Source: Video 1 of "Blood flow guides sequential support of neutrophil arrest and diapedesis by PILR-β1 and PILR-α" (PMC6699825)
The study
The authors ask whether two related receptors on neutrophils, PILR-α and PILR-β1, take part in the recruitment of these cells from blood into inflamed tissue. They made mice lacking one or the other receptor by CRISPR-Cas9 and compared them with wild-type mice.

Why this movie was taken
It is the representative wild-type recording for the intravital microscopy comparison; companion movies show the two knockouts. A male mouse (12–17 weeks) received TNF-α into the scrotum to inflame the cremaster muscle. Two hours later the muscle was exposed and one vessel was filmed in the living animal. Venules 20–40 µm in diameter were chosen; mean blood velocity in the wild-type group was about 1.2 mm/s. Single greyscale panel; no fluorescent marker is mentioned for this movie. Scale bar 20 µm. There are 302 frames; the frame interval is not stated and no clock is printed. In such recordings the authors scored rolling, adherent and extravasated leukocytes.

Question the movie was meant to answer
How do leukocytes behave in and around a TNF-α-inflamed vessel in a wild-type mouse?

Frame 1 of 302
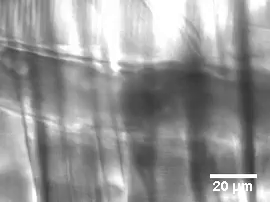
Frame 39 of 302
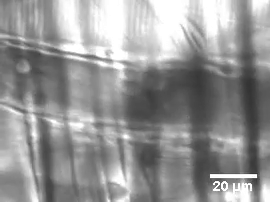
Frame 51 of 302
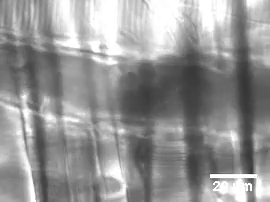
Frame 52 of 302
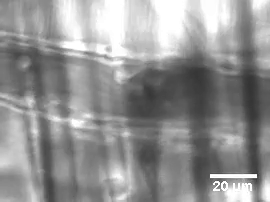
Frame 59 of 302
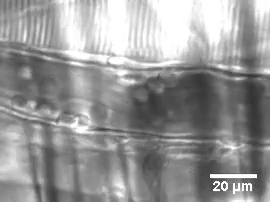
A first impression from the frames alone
The lumen turns abruptly darker at mid-vessel, possibly marking a hidden junction or depth change at the braking site. Seen: the downstream half of the blood column is much darker than the upstream half, with a rounded, slightly scalloped upstream border that moves with the tissue and recurs from frame 1 to 302. Rollers slow repeatedly at this border, and the upper wall changes slope near it. The notes never explain the dark zone. Established: a longer path through haemoglobin-containing blood transmits less light, and venular confluences have disturbed flow that can favour adhesion. Inference: a tributary joining from below, or a vessel bending or deepening in depth, could darken the column and change local shear. Shadow from overlying muscle is the simplest alternative, but the darkness is most obvious within the lumen.

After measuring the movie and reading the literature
Dark patch in venule: part muscle, part unresolved
In one film of an inflamed mouse venule, a fixed dark patch about 40 µm long is partly the shadow of muscle fibres crossing the vessel and partly an extra darkening seen only inside the blood column, and a single flat movie cannot tell whether that extra part is a hidden bend, a side branch or more shading.

What matters most could not be tested: there is no z-stack, no plasma tracer and no measurable red-cell speed, so a hidden junction, a depth change and local shear are all inference. Everything below concerns one vessel.

The dark zone is real and fixed in the tissue. After registration the blood column falls from about 148 grey levels to about 75 at mid-vessel in both time sets examined. It is not the whole downstream half. It is a patch about 40 µm long, beyond which the lumen regains the grey level of the far upstream segment (about 109 against 107). Its edge looks stark partly because it borders an unusually bright window.

Muscle clearly contributes. All three dark bars in and beside the patch continue below the vessel, and the border is nearly straight and lies 7-9 pixels from a fibre edge. Breathing carries the tissue through focus: the border is steeper when the vessel wall is blurred, and its sharpness follows a muscle bar, not the wall. The edge probably lies off the wall's mid-plane, which suits fibres but does not exclude a deeper vessel part.

Muscle seen beside the vessel does not account for all of it. Between bars the lumen is 0.56-0.58 of the bright window, while tissue below is unchanged and tissue above slightly brighter. The tissue above is partly saturated and the grey scale may be nonlinear.

Flow gives mixed evidence. Streaks turn from +14-17 degrees upstream to -5 to -7 within the patch and +13 beyond, in all three thirds of the movie at the site tested, a wider swing than either wall makes up to the patch. But the upper wall bulges there, an adherent cell lies nearby, Video 3 shows as wide a swing along a curved vessel, and tracked cells do not share the turn (4 up, 3 down, 1 level of 8). No second wall or inflow was found.

Repeated braking at the border is not supported. Of nine cells measured on both sides of its approach, four slowed and five sped up; all four were on the upper side (4 of 7), where adherent cells and the bulge are simpler causes (cause inferred).

Both companion movies also show fixed dark patches, one parallel to muscle fibres. The paper does not discuss shading, depth or branches in the passages read, and Figures 2 and 4 are bar charts. Arrest after vessel expansions is already published (PMC6008471).

I put muscle or illumination alone at about 45% and an added depth change or branch at about 40%. As it stands, this is a caution about reading anatomy from transmitted-light brightness.

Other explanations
1. Depth change or hidden branch adding blood path, about 40%. FOR: residue confined to the lumen; streaks point +14 to +17 degrees at x 90-125, -5 to -7 at x 155-185 (95% CI -9.4 to -5.7 at 170-185; negative in 3 of 3 thirds of the movie) and +13 at x 210-235, against upper wall +8.8, -2.3, +17.2 and lower wall +6.4, +0.9, +10.6. AGAINST: no second wall or clear inflow found by eye; streaks partly follow the bulging upper wall; a cell near x 150, y 80 could bend adjacent streaks; residual static edges may remain in the maps; in Video 3 streaks swing just as far (-9 to +14) along a visibly curved vessel, so the swing is not specific to a junction; of 8 cells with a track between x 160 and 190, 4 moved up, 3 down and 1 stayed level, so cells do not share the upward turn.
2. Unusually bright upstream window and no true dark zone, about 10%. FOR: lumen exceeds tissue below at x 75-115 (1.12-1.14). AGAINST: normalised to both sides the patch (0.48-0.57) is below the far upstream (0.63-0.67).
3. Red-cell crowding or stasis, about 5%. AGAINST: the patch is fixed and steady and cells pass through it.
Upper-side slowing: adherent cells and the wall bulge are simpler causes (inference).

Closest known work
Nearest, opened in passages: PMC6008471. In inflamed mouse pial vessels leukocytes appeared to adhere preferentially after volume expansions, including capillary-to-venule transitions. Same: geometry-linked arrest in inflamed vessels. Differs: geometry was seen there with vessel dye and two-photon imaging; here it is only guessed from brightness, and slowing is inconsistent (4 of 9 cells).
PMC4735796, opened in passages: 2D simulation of red cells at converging bifurcations, with distorted streamlines and a cell-poor region at the confluence. Same: streamline bending. Differs: simulation only; a cell-poor region would look brighter, not darker (inference).
PMC2740820, abstract opening only: white cells marginate downstream of sudden expansions in microchannels.
What is left as new: nothing established. Eight searches returned no report of this dark patch.

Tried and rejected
First registration call failed and was replaced. Patch-by-patch parallax did not separate muscle from vessel (sd about 0.8 px): uninformative, and so no support for either reading. Kymograph cross-correlation lags were noisy and inconsistent; structure-tensor speeds in that call showed slower bins at x 100-130 in several rows but also at other x positions, affected by static features. First streak map superseded by the focus-matched map with block bootstrap. Below-edge fit in the sharp-wall stack jumped between two edges, so only the blurred-wall fit was used. Video 3 normalised ratio is missing over part of the field. My first version called slowing an upper-side tendency from medians; per-cell counts (4 of 9) weakened it.

